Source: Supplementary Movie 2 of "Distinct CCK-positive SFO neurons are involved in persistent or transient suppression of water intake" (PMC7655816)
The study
The authors examine cholecystokinin (CCK)-producing neurons in the subfornical organ (SFO), a forebrain site involved in thirst, and test what these cells do in the control of water intake in mice.

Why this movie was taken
It is part of the single-cell recording of these neurons in freely moving mice. CCK-Cre mice received a Cre-dependent AAV in the SFO, so that CCK-positive neurons express the calcium sensor GCaMP6f (brighter when calcium rises). A head-mounted miniature microscope images them through a GRIN lens placed above the SFO. In these experiments drinking was induced by a subcutaneous injection of 3 M NaCl. Top: behaviour camera view of the mouse. Bottom: greyscale calcium images labelled DFF, apparently fluorescence change relative to a baseline; the baseline used for this display is not stated. The player clock runs from 0 to 61.0 s, with playback marked 2x. No scale bar is visible.

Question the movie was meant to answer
Does the calcium signal of individual CCK-positive neurons change in relation to drinking, and if so, in which cells, when and for how long?

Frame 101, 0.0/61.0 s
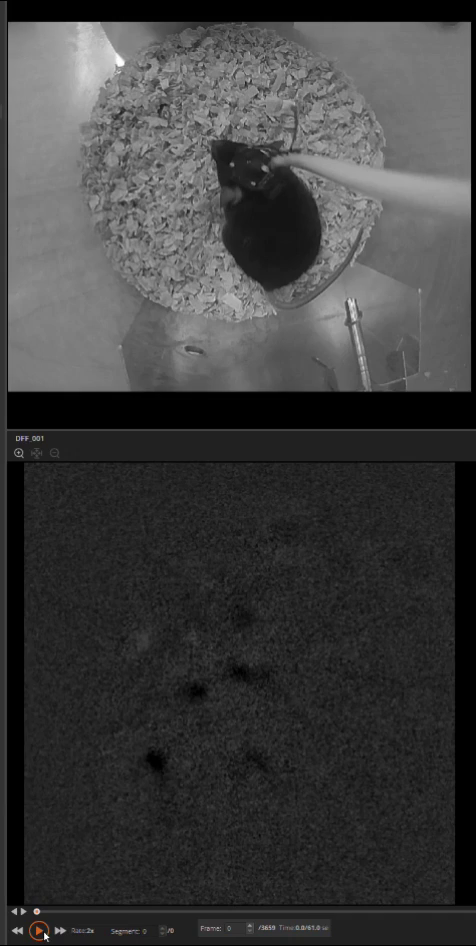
The subfornical organ lies at the brain's fluid boundary: its capillaries lack a tight blood-brain barrier, so its neurons can sense blood sodium, osmolality and angiotensin II. From other work, its excitatory thirst neurons promote drinking and fall quiet within seconds of licking, well before absorbed water corrects the blood, while local GABAergic neurons restrain them. CCK neurons could add either a slow readout of body fluid state or a fast signal tied to the act of drinking. Hypertonic NaCl draws water out of cells and creates thirst, and GCaMP6f reports calcium, an indirect measure of firing, in each CCK neuron.

At this moment the mouse is on the bedding with its head turned away from the metal tube, probably the water spout, so it is not drinking there. The CCK neurons show no strong calcium rise. Instead, about five soma-sized patches, three of them pronounced, sit below the display baseline, and one or two others are faintly above it. With the baseline unstated, these dark cells need not be inhibited; if it is an average over the recording, they may simply be cells that become more active at another time. Whether they brighten with drinking is the test.

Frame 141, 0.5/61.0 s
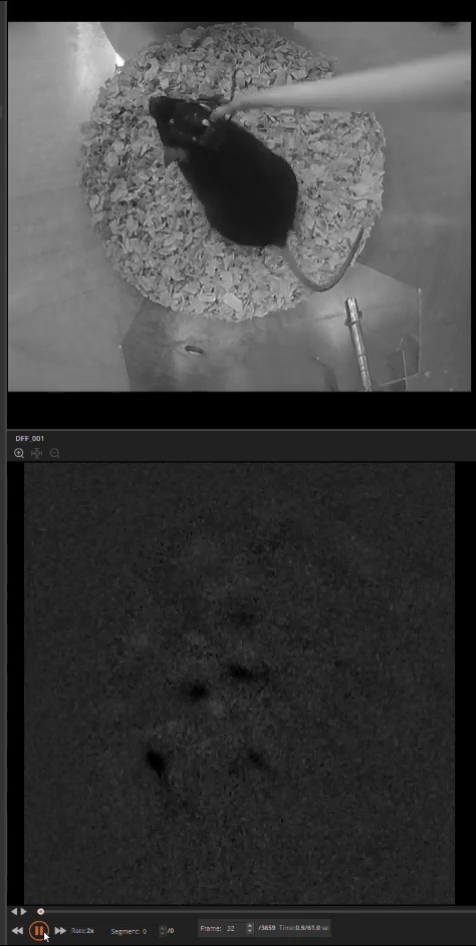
The CCK neurons hold their calcium nearly steady while the mouse starts to walk, stretching forward across the bedding and carrying its head further from the tube. The same roughly five cells stay below the display baseline, in the same places, and none shows a clear calcium rise; the one or two faintly raised patches vary too little to count as responses.

GCaMP6f can report a burst of spikes within a few hundred milliseconds, so a strong, immediate response to this movement should have begun to show. Its absence gives a first, brief control: stepping and turning the head do not by themselves obviously recruit these cells, and the stable positions argue against brain motion producing false signals. Half a second cannot exclude weaker or slower effects. Blood sodium would hardly change in so short a time, so this steadiness does not tell us whether the cells track body fluid state.

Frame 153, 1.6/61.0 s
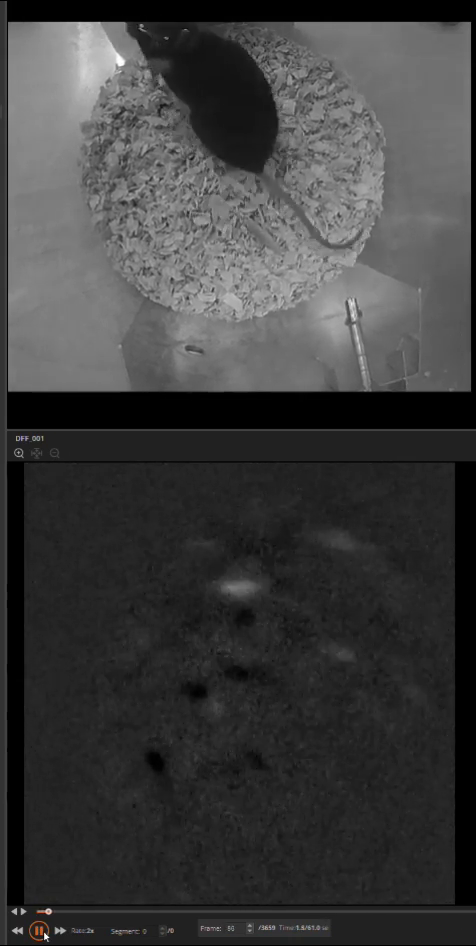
Several CCK neurons now raise their calcium while the mouse walks away from the metal tube, so activity in this population does not require drinking there. The rises are staggered: one soma-sized patch brightens first and fades within about a second, while a neighbour climbs to become the strongest signal. Two weaker patches off to one side follow. The five cells below baseline stay there, so only a subset is recruited.

This sequence suggests separate bursts of firing rather than one shared drive. A change in blood sodium would be too slow to explain it; arousal, exploration or spontaneous firing are possible causes. The staggered onsets and steady dark cells argue against whole-field motion, but the strongest patch lies beside a darkening one, so a small local shift could contribute.

My earlier note's suggestion that walking does not recruit these cells now looks too strong. The head ends partly out of view, so its mouth cannot be judged.

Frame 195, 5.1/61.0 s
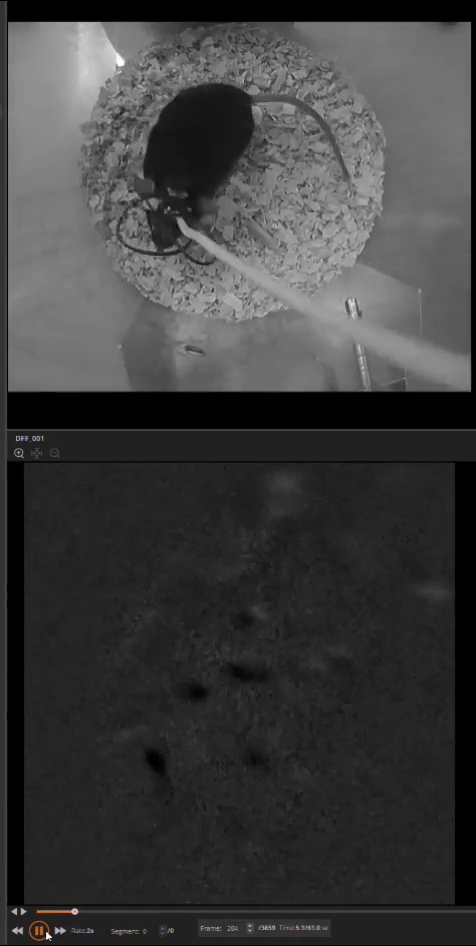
The CCK neurons' activity passes from cell to cell and then subsides, all before the mouse reaches the tube. The strongest patch fades over roughly a second or two while one to its side peaks and then declines. As the mouse turns back, separate patches brighten elsewhere, including one near the edge of the field and a brief one beside a dark cell. By the end only a few weak signals remain.

Short, staggered rises fit brief firing in individual cells, with the decays reflecting falling calcium and the sensor's own kinetics. Arousal or exploration may contribute, but no single movement recruits the group together. The darkest cells hold their place and level through the turn, arguing against whole-field motion. The dark patch beside the strongest cell, however, weakens as that cell fades, so a local shift remains possible there.

The mouse now faces back toward the tube's side of the arena but is still away from it, giving a quiet, pre-drinking reference.

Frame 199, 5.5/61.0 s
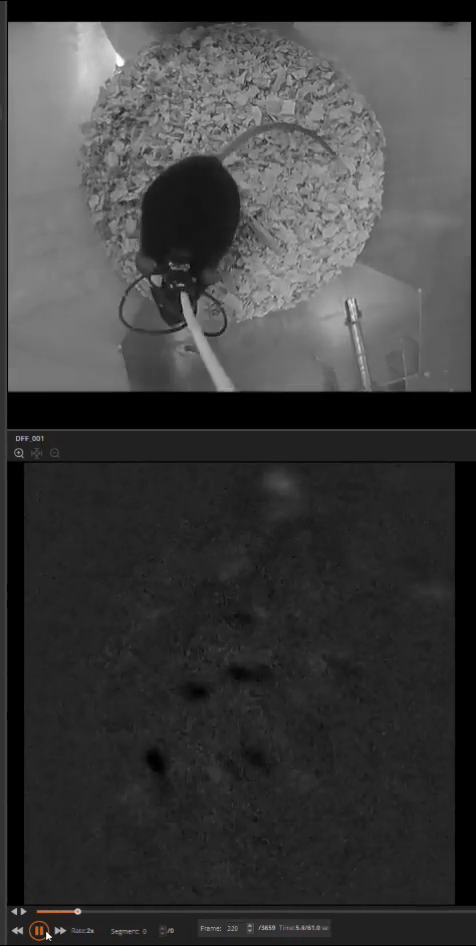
The CCK neurons stay mostly quiet as the mouse strides off the bedding toward the arena floor on the tube's side. The weak signals left from the earlier bursts keep fading: the patch near the edge of the field dims, as do the one beside a dark cell and the faint pair to the side. Loss over a few hundred milliseconds is about what GCaMP6f gives once firing slows and calcium is cleared. One patch at the far end of the field does the opposite, holding and brightening slightly, so the cells still do not act as one group.

The three darkest cells keep their place and level through this fast walk, so locomotion alone neither drives them nor visibly shifts the field.

The snout nears a small oval mark or opening on the floor, well to the side of the metal tube. No licking is visible, and I cannot tell whether water is available there. This is still approach or exploration, and shows no clear anticipatory rise across the population.

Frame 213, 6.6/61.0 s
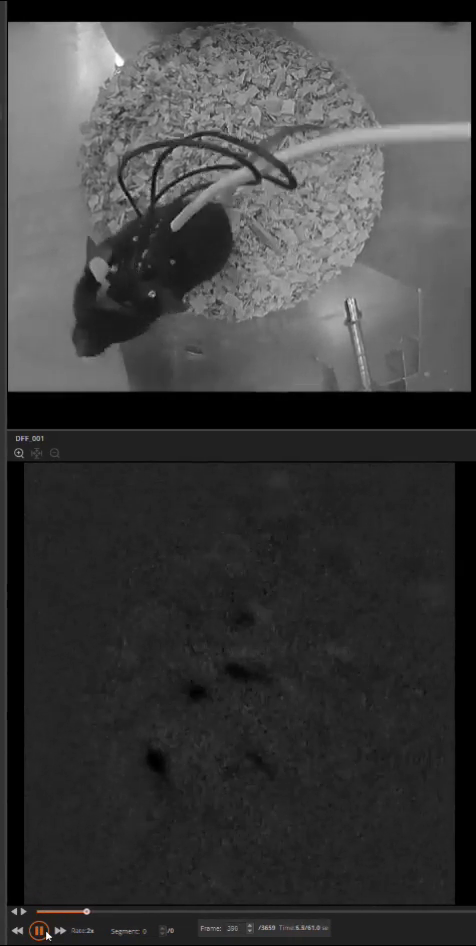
The CCK neurons return to a quiet state as the mouse lifts its head, swings its snout past the floor opening and turns away from the tube, with no visible licking. The far-end patch that had held against the general decline now fades too, mostly within the first half of this second, and the one near the edge of the field dims with it. This fits a brief burst in that cell that ended, with calcium then being cleared, rather than a build-up toward drinking. A faint patch to the side rises and is nearly gone by the end, too weak to weigh heavily.

The three darkest cells hold their level and place through the abrupt head swing, arguing against whole-field motion. The lower, fainter dark cell thins toward baseline, perhaps regaining some calcium, though a slight focus change could do the same.

Passing the opening and steering away from the tube thus recruit no group response, leaving a low reference before any drinking.

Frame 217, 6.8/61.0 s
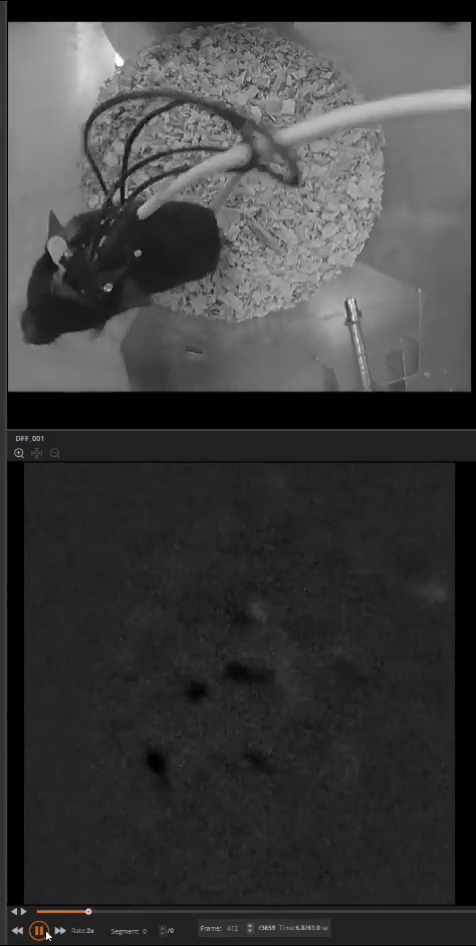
Two CCK neurons, or their processes, appear to begin small calcium rises as the mouse moves further from the metal tube with no visible licking. One weak patch emerges near the edge of the field and another beside the uppermost dark cell; both grow over about 0.2 s, fast enough for GCaMP6f to be reporting a short burst of spikes. Similar patches rose and faded earlier, so these may be repeat events in the same cells, though that match is tentative.

The edge patch is the cleaner candidate. The other brightens just as the adjoining dark cell fades, so a small tissue or focus shift during the head movement could contribute. The three darkest cells stay in place and below baseline, arguing against a large shift or a group response.

The lower faint dark cell looks fuller again, which weakens my suggestion that it was regaining calcium. Sparse activity thus continues without drinking.

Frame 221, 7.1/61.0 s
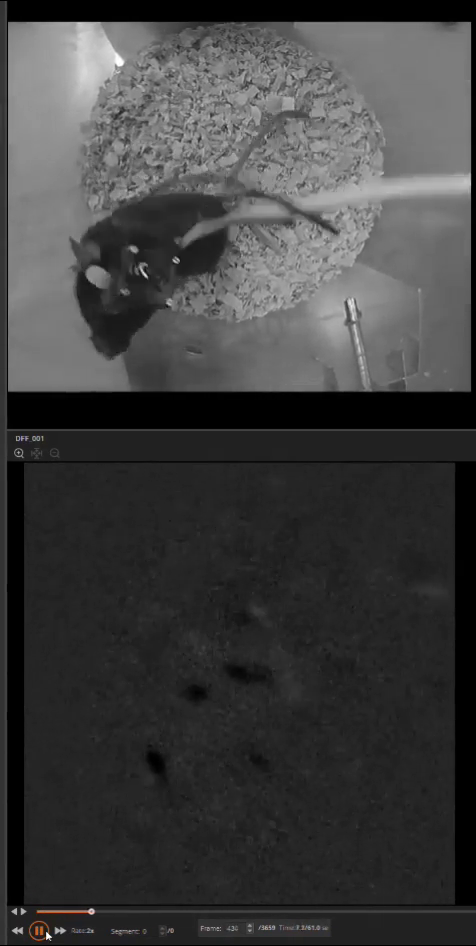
The two small calcium rises do not develop further. The CCK neuron near the edge of the field dims over a few hundred milliseconds, and the patch beside the uppermost dark cell weakens with it. Brief, low-level firing that stops while calcium is cleared would produce this, so neither rise looks like the start of a sustained response. The adjoining dark cell becomes a little clearer as its bright neighbour fades, which keeps a small local shift or focus change possible there.

The mouse meanwhile swings its head back from the arena wall toward the floor opening, but its snout stays short of it and far from the metal tube, with no visible licking. The three darkest cells stay in place and below baseline through this turn, so reorienting brings no group response. The lower faint dark cell nearly vanishes and then returns, too unsteady to read as changing activity in that cell.

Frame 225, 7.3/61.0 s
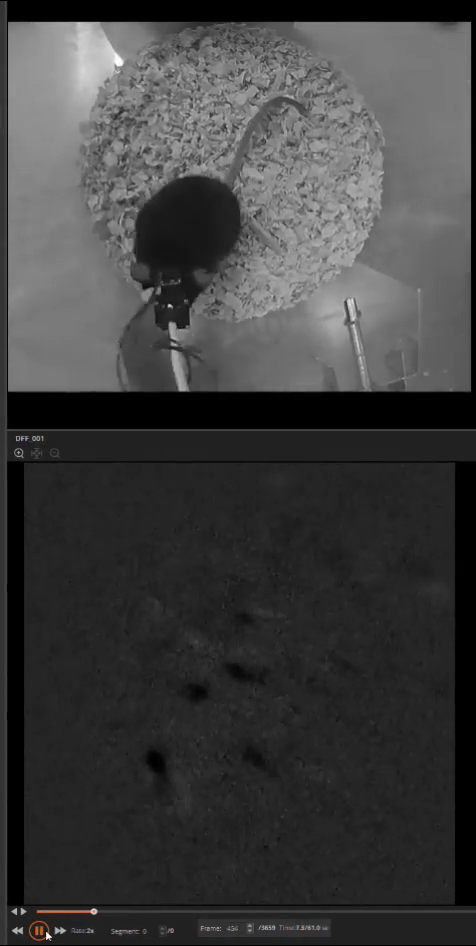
The CCK neurons stay quiet through an abrupt change of posture: the mouse pulls its forequarters round and bows its head, so the microscope now points forward and its snout is hidden beneath. This could be sniffing the floor or the start of grooming. The mouth cannot be seen, so licking at the floor opening cannot be ruled out, but the metal tube remains out of reach.

The cell near the edge of the field keeps dimming, as expected when firing has stopped and calcium is being cleared, and the patch beside the uppermost dark cell thins to a faint streak. Very weak patches appear to the side of the dark cells, too faint to count as recruitment.

The lower faint dark cell deepens, with a brief pale haze beside it, more likely a slight tissue or focus shift from the head movement than a drop in firing. The three darkest cells hold their positions, so any such shift is small. Bowing the head therefore evokes no clear group response.

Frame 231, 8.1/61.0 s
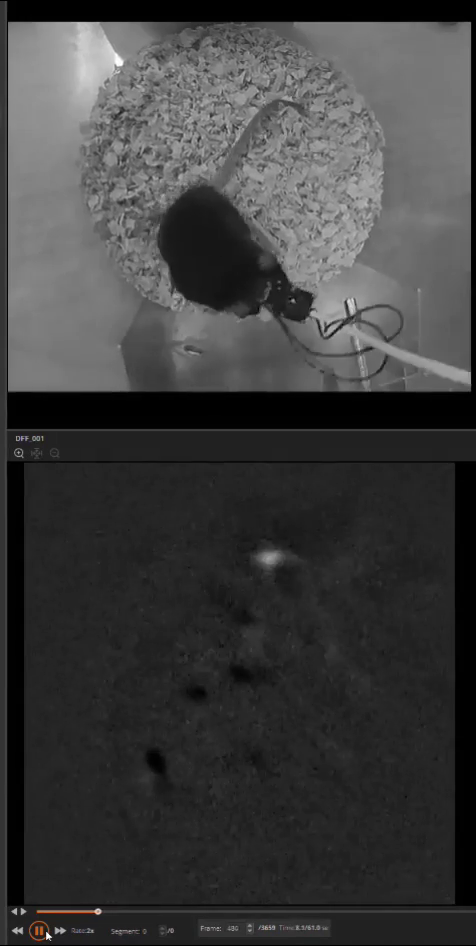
One CCK neuron fires strongly as the mouse swings its head round toward the metal tube. Its patch, lying beyond the uppermost dark cell, is absent as the turn begins, bright within about 0.3 s and slightly brighter by the end. So steep a rise fits a burst of spikes reported by GCaMP6f, not a slow reading of blood sodium.

The microscope ends pointing at the tube but still short of it, and the mouth is hidden, so tube contact is not evident. Anticipation of drinking, the turn itself or spontaneous firing could each explain this burst, and one cell in one turn cannot separate them.

Faint dark areas appear beside the active patch and around the uppermost dark cell, so the tissue may have shifted slightly. They are far weaker than the patch, however, and the three darkest cells stay put, making movement alone an unlikely cause. The lower faint dark cell again nears baseline, as it has before. The rest of the population is not visibly recruited.

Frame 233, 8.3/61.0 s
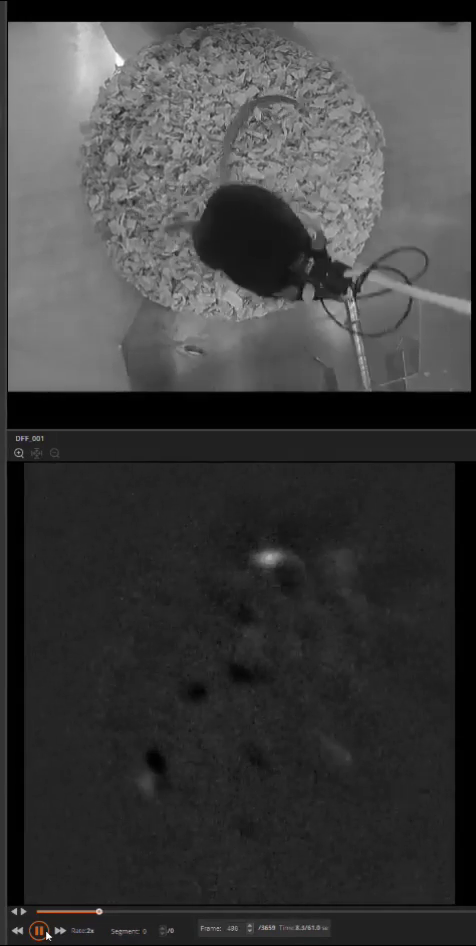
The already active CCK neuron stays high as the mouse brings its head to the tip of the metal tube, the first time in this movie it is close enough to drink there. Because this cell's rise began during the approach, arrival at the tube cannot have triggered it. Its continued brightness could mean further firing or simply calcium not yet cleared.

A few other cells may be joining weakly: an elongated patch appears well to one side, a diffuse one lies beyond the bright cell, and another emerges against the lowest dark cell. That last one, a bright edge beside a dark one, could come from a small tissue shift as the head stops; dark areas near the active cell and the lower faint dark cell also deepen. The side patch has no obvious dark partner and is the cleaner candidate.

The microscope hides the mouth, so licking is possible but unconfirmed. The three darkest cells remain below baseline, so there is no population-wide response yet.

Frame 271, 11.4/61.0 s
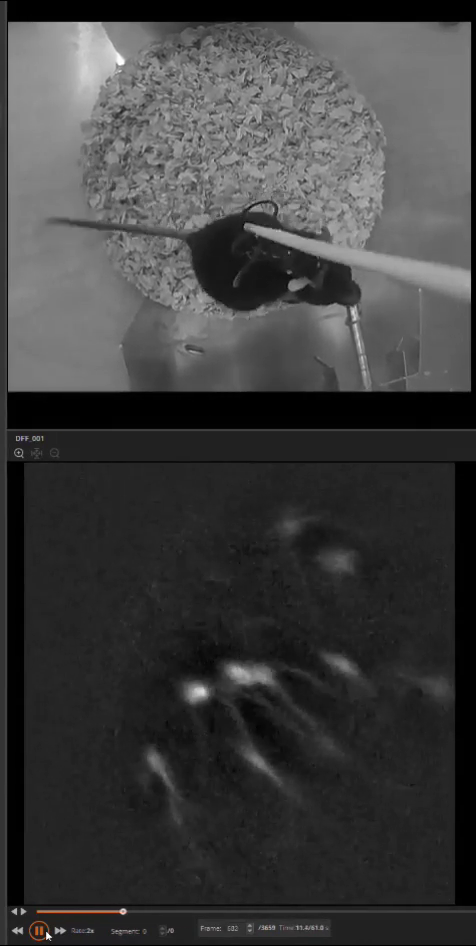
A group of CCK neurons now fires together while the mouse keeps its snout at the tube tip, probably drinking, although individual licks cannot be seen. The response is delayed. For a little over two seconds the dark cells stay below baseline, while the cell active during the approach fades and others burst separately: the neighbour of the lowest dark cell near 8.7 s and a far-off cell near 10 s. A cell well to the side of the central pair then leads at about 10.4 s. The central pair, the cell beside it and the lower faint dark cell follow from about 10.7 s, and the lowest one by about 11 s. The uppermost dark cell only climbs back to baseline, so it is not clearly part of the group yet.

Fine processes light up with their somata, as expected when spikes raise calcium throughout a neuron; a tissue shift would not do this. The switch also supports the idea that these cells looked dark because the baseline includes their active periods.

The lowest dark cell brightens as its neighbour dims, so these are probably two cells rather than the shift artefact I suggested.

The timing fits a fast mouth or throat signal better than absorbed water correcting the blood. The tail swings and the body settles near the onset, so posture or arousal remains possible.

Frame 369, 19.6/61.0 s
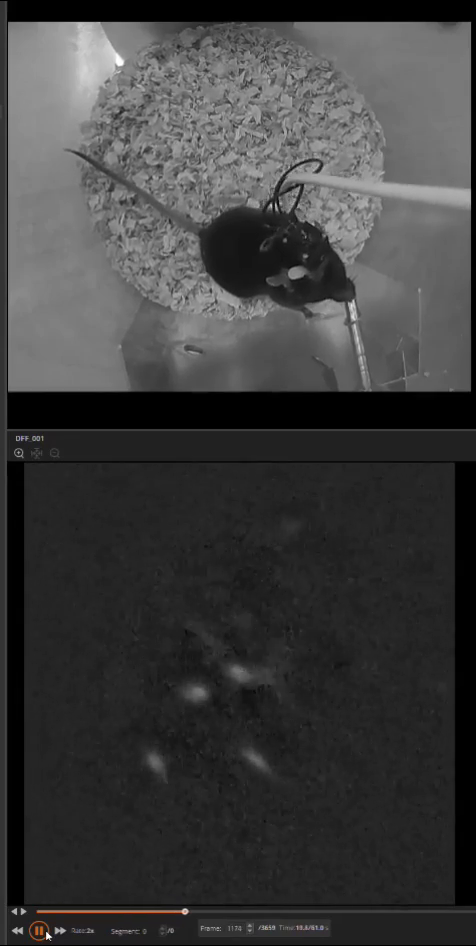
The CCK neurons keep responding, but in waves, and the mouse does not stay at the tube throughout: it lifts its snout off the tip from about 11.8 to 12.4 s and again from about 15.2 to 16.8 s. The group stays high until about 13 s, sinks by roughly a third by 14.2 s, rebounds to a peak near 15.1 s, falls by about 70% by 17.7 s, and rises once more to a lower peak near 19 s. Both rebounds start after the snout is back, about 2 s and 1 s later, and the second fall begins as the snout leaves. Interrupted drinking could therefore pace the waves, though licks are unresolved and the delays are not constant; adaptation or changing inhibition may add to it.

Each cell also follows its own course. The uppermost cell, beyond the central pair, joins only at the 15 s wave. The lower core cell then takes little part but recovers strongly in the 19 s wave, when the newcomer has faded. Outlying cells fade first, and four core cells end modestly active.

The repeated rises imply renewed firing and rule out bleaching as the sole cause of the dimming. Activity also continues while the snout is off the tube, partly because calcium takes a second or so to clear. Dark surrounds accompany the brightest cells and weaken with them, probably from image processing rather than inhibited neighbours.

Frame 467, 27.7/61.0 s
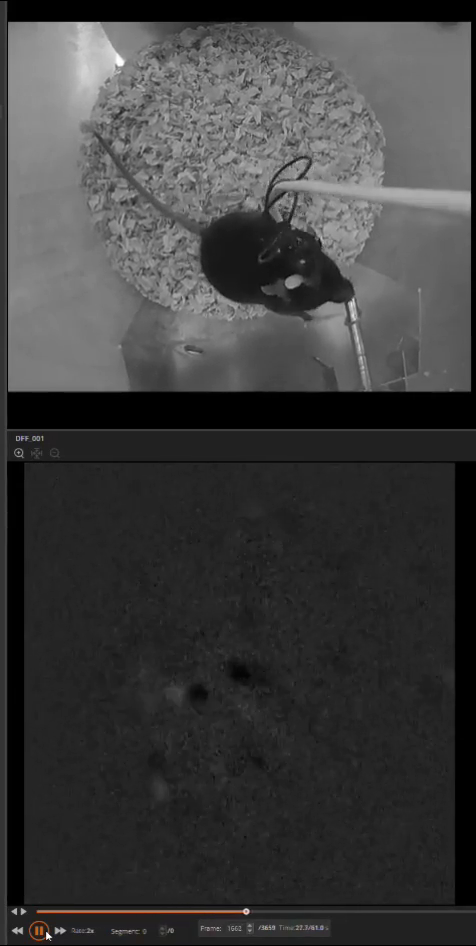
The group response of the CCK neurons ends while the mouse is still at the tube tip. The four core cells lose signal from about 19.5 s and are below baseline again by about 22 s, so firing has largely stopped and calcium is being cleared some 3 s before the mouse turns away at about 25.3 s. Unlike the earlier dips, no withdrawal of the snout accompanies this fall. Tube proximity and posture alone therefore do not sustain the response; a pause in licking or swallowing, adaptation or renewed inhibition could end it, and unresolved licks prevent a choice.

Two neighbours beside and below the lowest core cell behave differently, brightening from about 21 s as the core falls silent. One stays bright for several seconds while that core cell goes dark, supporting my reading of separate cells.

The turn away evokes no group response: the lowest and uppermost dark cells rise together, slightly above baseline for less than a second, while the central pair and the cell beside it stay below. The snout is back at the tip by about 27.2 s, yet at 27.7 s only weak patches accompany the dark cells. The earlier response also lagged arrival, so this absence may be early. The return of the original dark pattern again favours a baseline that includes active periods.

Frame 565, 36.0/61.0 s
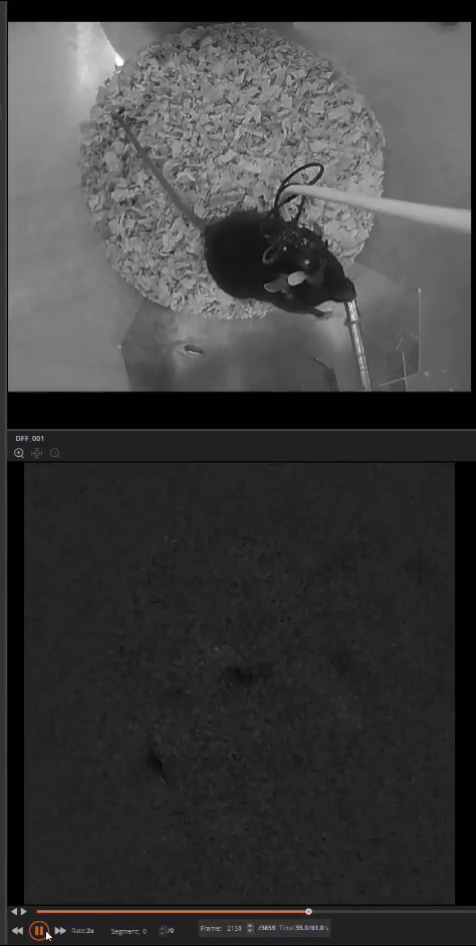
The CCK neurons fire again during the second visit to the tube, after a delay like that of the first. The core cells are below baseline until about 29.3 s, roughly 2.1 s after the snout regained the tip, while the weak signals beside them fade. The central pair, the cell beside it and the lower core cell then rise within half a second and peak near 30 s, with fine processes visible. A similar lag on both visits suggests a repeatable signal from licking or swallowing rather than chance bursts, though licks remain unresolved. The membership is narrower this time: the lowest and uppermost cells only approach baseline and the cell to the side stays quiet.

This response is also briefer. The cells are near baseline by about 31.9 s; the cell beside the pair and the lower core cell recover weakly near 33.2 s, and the first flickers again near 35.5 s. The snout is at the tip for most of this time but slips to its side at about 30.7 and 34.3 s, so short pauses in drinking may contribute, as may adaptation or declining thirst. The cell beside the pair ends near baseline, still above its level before drinking, so it may not be fully silent. The head cable swings similarly during one active and one silent moment, so tugging is an unlikely driver.

